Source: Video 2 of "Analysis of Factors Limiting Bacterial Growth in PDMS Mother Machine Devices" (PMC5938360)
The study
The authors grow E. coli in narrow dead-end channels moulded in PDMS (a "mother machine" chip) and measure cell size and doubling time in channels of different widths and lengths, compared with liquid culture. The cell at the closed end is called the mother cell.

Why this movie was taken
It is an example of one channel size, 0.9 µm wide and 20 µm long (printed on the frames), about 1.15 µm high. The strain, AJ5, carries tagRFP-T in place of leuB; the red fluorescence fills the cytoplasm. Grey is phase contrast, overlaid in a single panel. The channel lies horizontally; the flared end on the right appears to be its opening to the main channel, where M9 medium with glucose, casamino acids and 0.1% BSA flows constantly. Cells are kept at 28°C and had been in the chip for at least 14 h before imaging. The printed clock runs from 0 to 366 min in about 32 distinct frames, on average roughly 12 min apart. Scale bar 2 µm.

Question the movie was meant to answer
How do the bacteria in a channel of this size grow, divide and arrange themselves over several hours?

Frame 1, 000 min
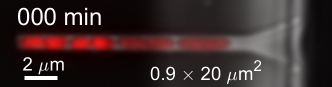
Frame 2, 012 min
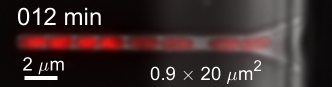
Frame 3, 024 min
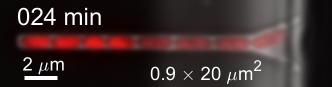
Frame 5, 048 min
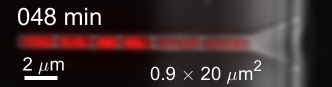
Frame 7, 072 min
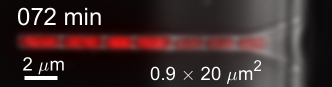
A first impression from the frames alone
Deep cells may be short of leucine, with tagRFP-T brightness tracking that shortage. Seen: deeper cells are usually slower and brighter (frames 1-3, 12-16, 18-27), and the mother dims as she speeds up late. Established: leuB encodes an enzyme of leucine synthesis, so replacing it should make the strain depend on leucine from the casamino acids; the leu operon is also controlled by leucine availability. Inference: leucine reaching the closed end past consuming neighbours could be the specific limit, not nutrients in general. If tagRFP-T is under leu-operon control, brightness could partly report local leucine shortage instead of only slow dilution. The background does not state the promoter, and the slow bright third cell between growing neighbours (frames 3-11) shows supply cannot be the whole story.

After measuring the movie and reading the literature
Slow-growing cells look brighter; leucine shortage not shown
In three channels, bacteria growing more slowly tended to be redder at any given depth, as a steadily made protein thinned out by growth would be, and the movies give no sign that depth-related leucine shortage is the cause, though nobody has tested that by adding leucine.

What cannot be said comes first: no movie here adds leucine, restores leuB or carries a second reporter, so the cause of the pattern is inferred.

E. coli AJ5 has a red protein in place of leuB. The reader proposed that cells at the closed end run short of leucine and that their redness reports it.

In the main movie, inner cells are brighter in 29 of 30 frames, and growth rises toward the mouth in 22 of 30, weakly overall (rho 0.32) and not at all in the last frames. But the brightest contrast is a step between two family lines, about 192 against 86 units, which travels outward with the cells. So a given stretch of channel is dim, then bright, then dim.

Two further channels were measured. The link between brightness and slow growth repeats in both (25 of 30 frames in the main movie, 10 of 10 and 9 of 10 in Videos 1 and 3). The depth gradient does not repeat overall, though late Video 1 resembles the main movie and Video 3 leans the other way. At equal depth the brighter half is slower in 11 of 11 windows, but beyond two standard errors in only 6, and in the main movie not in the innermost or outermost window. Allowing for segment length weakens the link to about -0.4 in two movies without removing it.

The Video 1 mother is the most telling single cell. Always at the closed end, she first grows faster than liquid culture while fading to 62 units, then slows and brightens to 156. Standing starvation at the closed end does not predict that.

The donor strain is recorded as deltaleuB::Pj23100 tagRFP-T, a synthetic constitutive promoter. A steadily made protein concentrates when growth slows; this is known theory. A constant-synthesis model fits the Video 1 mother well (R2 0.79, or 0.97 with assumed slow maturation), where constant growth fails. It is not decisive in the main movie, where constant growth gives 0.82 against 0.91, and it fits Video 3 poorly (0.27). Without maturation, apparent synthesis in Video 1 rises as growth falls, so real changes in expression remain possible.

The authors name leucine as essential and reject its depletion by a transport model, not by experiment; their nutrient curve lies fairly near the data. Leucine limits in longer channels therefore stay open.

Conclusion, for three channels only: bright goes with slow, following lineage more than depth; dilution is the likely cause; the leucine reading is unsupported. Little is new.

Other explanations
1. Leucine shortage at depth with a leucine-reporting label: about 3%. Against: constitutive promoter recorded for the source strain; no consistent brightness-depth gradient in 2 of 2 other channels; the closed-end mother in Video 1 grows early at about 0.8-0.95/h, above the 0.58/h implied by the 71.6 min liquid doubling. For: leuB is replaced, leucine is essential, and transcriptional read-through from the leu operon was not excluded.
2. Leucine or general nutrient shortage slowing deep cells, with brightness following by dilution: about 10%. For: growth rises toward the mouth in 22 of 30 main frames and late in Video 1 (0.55). Against: it goes to 0.01 in the main movie once brightness is held fixed, although that control is imperfect because brightness itself carries growth history; Video 3 has the opposite sign (2 of 10 frames positive, 7 negative).
3. Mechanical drag on inner cells, the authors' preferred limit: cannot be separated from rival 2 here.
4. Photobleaching: not the main driver, since the Video 1 mother more than doubles in brightness late; a 0.1/h loss changes the fits little.
5. Measurement or display artefact: segment length correlates with brightness (-0.26 to -0.46), so it was controlled; the link remains (-0.40, -0.39, -0.53). Phase halo is removed by red minus green and nothing saturates.
6. Expression burden or real synthesis changes with growth: about 7%, not excluded.

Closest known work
PMC5938360 (opened, source): same movies; raises and rejects leucine depletion by model; no brightness analysis.
PMC4469896 (opened, passages): lists FW1401 as deltaleuB::Pj23100 tagRFP-T::aph frt and describes the synthetic constitutive promoter used at leuB; no test of growth against brightness.
PMC6192656 (opened, passages; nearest for the mechanism): theory in which growth dilutes protein, so upward growth fluctuations lower concentration after a delay ('dilution mode'). Same idea; differs in having no dead-end depth question and no tagRFP-T.
PMC6207721 (search listing only): stochastic expression-growth model.
Left as new: only that this known kind of link is visible in three of these particular movies and follows lineage more than depth.

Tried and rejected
Needed and not possible here: adding leucine, a leuB+ strain, a second reporter, raw unscaled fluorescence.
Run: depth versus brightness by partial correlation and same-depth windows; control for segment length and clock time, added on re-check because short segments read dimmer or brighter with blur (the link weakens from about -0.5 to about -0.4 in two movies, and survives); constant, time-reversed and swapped growth controls (decisive only for Video 1; swapped growth fails in both); shared synthesis rate (worse); saturation (none). Frame 33 repeats frame 32 and was dropped; the last step is 6 min. A deep constriction counts as a boundary, so some 'cells' are half-cells. Bootstrap blocks are few. Searches found no other leucine-gradient report.

